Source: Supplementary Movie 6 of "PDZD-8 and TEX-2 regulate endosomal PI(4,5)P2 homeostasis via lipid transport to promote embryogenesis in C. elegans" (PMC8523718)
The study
The authors use the early C. elegans embryo to ask how cells control the lipid PI(4,5)P2 on internal membranes. They study four proteins that carry a lipid-harbouring SMP domain and a hydrophobic stretch for anchoring in the endoplasmic reticulum. PDZD-8 is one of them.

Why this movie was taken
It is part of the work on where PDZD-8 sits in the cell. It is a close-up of one late endosome in a live early embryo from wild-type animals (no mutation or RNAi). Both proteins are tagged at their own genes, so levels are endogenous: PDZD-8::mNeonGreen (green) and mCherry::RAB-7 (red, late endosome marker). Three panels, left to right: green, red, merge. Spinning disc confocal, one image every 5 s, 12 frames; the printed clock runs from 0 to 55 (seconds, judging by the interval). Each panel is 5.28 µm x 4.18 µm; no scale bar is visible. The exact embryo stage is not stated for this movie.

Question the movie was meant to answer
How is the PDZD-8 signal distributed relative to the late endosome, and does this change over time?

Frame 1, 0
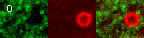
The late endosome here is a sorting and degradation station, carrying RAB-7 on the cytosolic face of its limiting membrane, and the ER network surrounds it. PDZD-8 is anchored in the ER by its hydrophobic stretch, which leaves its SMP domain free in the cytosol. In other proteins, SMP domains hold lipids in a greasy groove and can shuttle them between membranes lying some tens of nanometres apart, and mammalian PDZD8 binds GTP-loaded Rab7. PDZD-8 could therefore work where ER touches endosome, perhaps helping to set the endosome's PI(4,5)P2. The movie asks whether PDZD-8 gathers at this membrane, and whether it stays there.

At the start, RAB-7 outlines a single round endosome about 1.6 µm across, with a dim lumen, as expected for a protein on the limiting membrane. PDZD-8 is spread through the cytoplasm as a grainy, uneven signal, consistent with ER, but is nearly absent from the endosome's interior. It does not coat the rim evenly: one compact spot sits at the edge of the RAB-7 ring, while much of the rim has little signal. That spot is probably an ER–endosome contact, but light microscopy cannot resolve the gap, and at this low endogenous level one frame cannot exclude chance overlap. Persistence will be the test.

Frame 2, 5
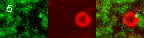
PDZD-8 still has a focus on the same side of the late endosome, now brighter and in fuller overlap with the RAB-7 rim. This favours a real association over chance overlap, though two time points cannot settle it. The endosome itself has moved only slightly, by about 0.1–0.2 µm, while the focus now sits a few tenths of a micrometre farther around the edge. If it is the same focus, the contact slid along the membrane, or the endosome rolled beneath it; at 5 s intervals, a new cluster forming nearby is also possible.

Just outside that focus, PDZD-8 now forms a broader patch beside the endosome, probably an ER element drawing close. The rest of the rim remains poor in PDZD-8. Elsewhere the grainy cytoplasmic pattern has largely rearranged, as expected for mobile ER, plus noise from a weak endogenous signal. RAB-7 keeps its closed ring, so the endosome shows no sign of fusing or dividing.

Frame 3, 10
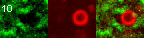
PDZD-8 keeps a spot at nearly the same place on the late endosome's rim, but so weakly that it no longer stands out from ordinary cytoplasmic patches. The endosome has drifted about 0.3 µm, and the RAB-7 ring and the spot shifted by similar amounts in the same direction, as expected if ER is tethered to the endosome and travels with it. Another faint RAB-7 structure, at the edge of view, drifted much the same way, so flow is also possible. The constant place on an otherwise poor rim gives modest support to a contact, and little to steady sliding. The dimming could mean that PDZD-8 molecules left the contact, or that it tilted slightly out of focus.

The broader PDZD-8 patch beside the focus is now more diffuse, while a bright elongated patch abuts another part of the rim, probably an ER element passing or starting a second contact. Most of the rim remains poor in PDZD-8. A pocket beside the endosome lacks both proteins, perhaps because another organelle, such as a yolk granule, excludes ER there. A small RAB-7 structure near the focus, only faint before, is now distinct, without visible fusion.

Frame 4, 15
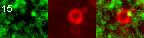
The PDZD-8 focus stays with the late endosome through its largest move so far. Endosome and focus shift together by about 0.5–0.6 µm, and the focus keeps nearly the same place on the RAB-7 rim, now compact and brighter. This recovery argues against a steady loss of PDZD-8 after the dimming at clock 10; local clustering or a return to focus could explain it. By contrast, the elongated patch no longer abuts the rim as a bright element, suggesting a passing ER element.

Shared motion alone does not prove tethering, because neighbouring faint RAB-7 structures moved roughly the same way, probably with cytoplasmic flow or embryo drift. Keeping its position on the rim while other PDZD-8 patches rearrange is better evidence for a stable contact.

The RAB-7 ring looks thicker and dimmer, with one brighter sector about a quarter-turn from the focus. The endosome has probably shifted in depth, though a RAB-7-rich domain is possible. One faint RAB-7 structure now lies close to the rim near the focus, but fusion is not visible.

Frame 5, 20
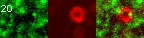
PDZD-8 keeps its focus on the late endosome's rim, but the contact is not fixed in place. The endosome moves about 0.3 µm while the focus moves less and in a different direction, ending roughly 0.3 µm farther around the RAB-7 ring. This tempers my earlier reading of a nearly constant position: the site persists but can shift. The RAB-7-rich sector has persisted and appears to turn in the same sense, so the endosome may have rolled with its contact attached. Sliding of the ER along the membrane remains possible.

A neighbouring faint RAB-7 structure moves away from the endosome, so shared flow cannot explain all the motion this time.

On the far side, a PDZD-8 patch has brightened and touches the rim, perhaps a second contact or a passing ER element. The small RAB-7 structure near the focus is no longer distinct; it may have left the focal plane, and fusion was not seen.

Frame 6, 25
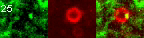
The PDZD-8 contact travels with the late endosome again, with little sliding. Endosome and focus both shift about 0.4 µm in the same direction, and the focus nearly keeps its place on the RAB-7 rim. The larger faint RAB-7 structure nearby barely moves, so bulk flow is a weaker explanation than at clock 15, and a physical link between ER and endosome is better supported.

The PDZD-8 focus has also stretched along the membrane, to roughly 0.5–0.6 µm, and overlaps RAB-7 fully. The contact may have widened as more PDZD-8 gathered, or an ER tubule may now lie along the rim; a tilt into the focal plane could look similar.

On the far side, the PDZD-8 patch has left the rim, so it was probably passing ER rather than a lasting second contact. The RAB-7 ring is more even and its lumen clearer. The rich sector is broader and less sharp, but RAB-7 remains about 20% above the ring's typical level there, still about a quarter-turn from the PDZD-8 focus. Its persistence keeps rolling of the endosome with its contact plausible at clock 20, although a slightly tilted ring could produce a similar arc.

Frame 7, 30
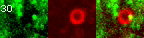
The late endosome reverses course and carries its PDZD-8 contact back with it. Endosome and focus together retrace about 0.4 µm of the previous step, leaving the focus at the same place on the RAB-7 rim. Holding position through both a move and its reversal is good evidence for a link. The surroundings follow only in part: the larger faint RAB-7 compartment moves about 0.2 µm and one small structure hardly at all, but another, on the contact's side, appears to go the same way by about 0.3 µm. Local flow is therefore not excluded, and a motor pulling first one way and then the other is also possible. These frames cannot show whether PDZD-8 makes the link or gathers at one made by other proteins.

The focus is rounder, so the stretching I noted at clock 25 was not the start of steady spreading along the membrane.

On the opposite side, PDZD-8 has brightened in an elongated patch whose end reaches the rim but barely overlaps RAB-7. This is probably an ER element moving in or coming into focus; earlier patches there did not last. The RAB-7 ring stays closed, with no visible fusion or division.

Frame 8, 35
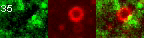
The PDZD-8 contact persists, but it shifts around the late endosome, as at clock 20. The endosome moves about 0.3 µm while the focus stays almost where it was, ending roughly 0.3 µm farther around the RAB-7 rim. The faint RAB-7 structures nearby move much as the endosome does, so local flow or drift could explain that motion, yet the focus does not follow. The link is therefore not rigid: the ER may be held back while the endosome slides or rolls past it, or PDZD-8 may have regrouped at a neighbouring site.

PDZD-8 now forms a broad patch outside the rim, continuous with the focus at this resolution. The contact is probably one edge of a larger ER element, which could hold it in place, although ER may simply have come into focus there. Only the edge of this patch overlaps RAB-7.

On the opposite side, the elongated PDZD-8 patch has shortened and dimmed, leaving only its end near the rim, which again suggests mobile ER.

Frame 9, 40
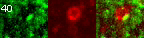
The late endosome keeps its PDZD-8 contact while the surrounding ER rearranges. The broad PDZD-8 patch outside the rim has dispersed into diffuse signal, but the focus remains, now compact, about 0.7 µm long, lying along the membrane and overlapping RAB-7 more fully. This weakens my clock 35 suggestion that a larger ER element held the contact in place. PDZD-8 is probably retained where the membranes meet, with or without other tethers, while ER farther out moves freely.

The endosome moves about 0.25 µm and the focus nearly 0.5 µm in much the same direction, so the focus ends slightly farther around the rim. Faint neighbouring RAB-7 structures also go that way, by about 0.4–0.8 µm, so flow probably carried much of the scene, with the endosome lagging.

The RAB-7 ring is dimmer and less even, probably from a shift in depth as at clock 15. Its bright sector again lies about a quarter-turn from the focus, much as at clocks 15 and 20. Both have now turned the same way overall, which favours an endosome that rolls with its contact attached. A faint RAB-7 structure, absent there at clock 35, now touches the rim on the side away from the contact. It could be a small vesicle docking or the start of a tubule; fusion is not resolved.

The far-side PDZD-8 patch has dispersed, again unlike the persistent contact.

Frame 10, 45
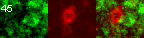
The PDZD-8 contact stays with the late endosome through another large move, but it weakens. Endosome and focus both shift about 0.6 µm in nearly the same direction, and the focus hardly changes its place around the RAB-7 rim, though it sits slightly farther out. Faint neighbouring RAB-7 structures are displaced by similar amounts, so flow or drift probably carried everything together. This interval adds little evidence for tethering beyond the contact's persistence.

PDZD-8 at the rim is now smaller and dimmer, and joins a broad patch outside whose brightest part lies about 1.2 µm from the focus, not at the endosome. PDZD-8 may have left the contact for adjoining ER, or the contact may have tilted out of focus; the dimming at clock 10 reversed.

The endosome is no longer round. Its RAB-7 outline has lengthened to about 2.2 by 1.5 µm, drawn out on the side where the faint RAB-7 structure touched at clock 40, and that side is now brighter. The structure may be docked or merging, or the membrane may be being pulled into a tubule. Its lumen also looks smaller and the ring dimmer, so a change in depth or movement during exposure probably adds to the change in shape. The larger faint RAB-7 compartment lies almost against the opposite end, without visible fusion.

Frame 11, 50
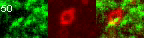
The PDZD-8 contact recovers and spreads along the late endosome, so the weakening at clock 45 was transient. PDZD-8 now forms a bright, elongated band about 1.2–1.4 µm long on the same side of the RAB-7 rim, its longest extent so far, in two lobes and reaching well farther around the membrane. The endosome moves only about 0.2 µm, so its displacement cannot account for this extension. An ER tubule or sheet edge may have come to lie against the endosome, or PDZD-8 may have gathered over a wider contact; refocusing could contribute. One end reaches slightly beyond the RAB-7 outline, as expected if the ER continues past the endosome, while the other overlies the edge of the lumen, so part of the contact may lie above or below the focal plane.

The broad outer PDZD-8 patch has broken up, leaving a separate element beside the band, while most of the remaining rim stays poor in PDZD-8. RAB-7 again encloses a clearer lumen, yet the outline is still about 2.2 by 1.5 µm and tapers opposite the contact. The change in shape therefore outlasts the blur of clock 45 and is probably real. The taper now carries stronger RAB-7, consistent with a small RAB-7 structure merging there or with local deformation; no fission is visible.

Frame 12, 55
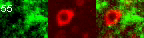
The late endosome loses most of its PDZD-8 contact signal in this last interval. The long band of clock 50 is gone, leaving only faint puncta on that side of the RAB-7 rim, no brighter than the general cytoplasmic signal. RAB-7 is sharp, with a clear lumen, so simple defocus of the whole endosome is a poor explanation. The contact may have come apart, or rolled above or below the focal plane. With no later frame, I cannot tell whether it would recover, as after clocks 10 and 45.

PDZD-8 now fills a broad patch over 2 µm long on another side, probably an ER sheet or dense cluster of tubules. Its edge abuts the tapered corner of the endosome with little overlap, so a new contact is possible but unproven. RAB-7 has brightened at that corner until it is the richest part of the ring. The RAB-7 structure first seen touching the rim on this side at clock 40 may have merged into it, though a RAB-7-rich domain or tubule base would look the same. The endosome drifts about 0.3 µm, as a neighbouring RAB-7 structure does.

Across the movie, PDZD-8 marks a restricted, mobile site on the endosome for about 50 s, never an even coat.

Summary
PDZD-8 is anchored in the ER, with its lipid-harbouring SMP domain probably facing the cytosol, so it could act on lipids where ER meets a RAB-7-positive late endosome. Here, PDZD-8 formed a mobile, grainy, ER-like pattern with one restricted focus on the endosome's rim. From 0 to 50 s a focus stayed associated with the endosome. It moved with the endosome at 10, 15, 25 and 30 s, including a 0.4 µm step at 25 s, when the larger neighbouring RAB-7 compartment barely moved, and the reversal of that step at 30 s. It shifted around the rim at 20 and 35 s. It dimmed at 10 and 45 s and recovered each time, becoming a band about 1.2–1.4 µm long at 50 s. At 55 s only faint puncta remained there, while a large PDZD-8 patch abutted another side. Other patches near the rim were brief, probably passing ER, although they returned to roughly the same far-side sector at 10, 20, 30 and 35 s. The endosome was round until about 35 s. A faint RAB-7 structure touched its rim at 40 s, and that side then became a drawn-out, RAB-7-rich corner; neither fusion nor fission was resolved. The simplest reading is a dynamic ER–endosome contact at which PDZD-8 is retained. In human cells, Rab7-GTP recruits ER-localized PDZD8 to late endosomes (PMC7371716).

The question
The movie answers this partly. PDZD-8 is not an even coat: it concentrates at one partial site overlapping or touching the RAB-7 rim, and is sparse in the lumen and along most of the rim. Clocks 15, 30 and 40 show this best; at 0 the focus lies just at the rim's outer edge. The distribution changes: the focus shifts around the rim, brightens, dims and lengthens (50), then is mostly lost from that site (55). Its bearing from the endosome's centre changes too smoothly over 0–50 s for chance overlap with passing patches to be likely, but continuity between 5 s frames is inferred. PDZD-8 signal across the whole field rose by roughly half during the movie, most clearly from 40 s, so the brightness of late patches is not purely local, and the brightest foci reach the display's limit. One plane, one endosome and no ER marker cannot prove membrane contact, exclude loss by tilting out of focus, or show tethering or PI(4,5)P2 control.

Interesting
1. The focus travelled about a quarter-turn around the rim between 0 and 40 s. From 10 to 40 s a RAB-7-rich sector turned the same way by a similar amount (about 60° against 70°), staying roughly a quarter-turn from the focus. This favours an endosome rolling with its contact over ER sliding across it. The drift is fairly certain; rolling is of moderate confidence, because the sector is weak and was not locked to the focus in every interval. Fast volumetric imaging with an ER marker and a fiducial mark on the endosome could test it.

2. PDZD-8 at the contact fluctuated over 5–10 s. This could be exchange with the surrounding ER, changing contact area or focus. Confidence is moderate for the fluctuation, low for its cause. Photobleaching the focus would test exchange; a PI(4,5)P2 sensor, with and without the SMP domain, would test a link to lipid levels.

3. The endosome lengthened from 45 s, to about 2.2 by 1.5 µm, on the side where a faint RAB-7 structure had touched it at 40 s. By 55 s that corner was the richest in RAB-7 and faced the large PDZD-8 patch. A small RAB-7 vesicle may have docked and merged, or a motor or ER attachment may be pulling out a tubule. The change in shape is fairly certain, since it outlasted the blur at 45 s; its cause is not. Faster imaging with ER and microtubule markers and a membrane-mixing reporter, and *pdzd-8* loss, could test this.

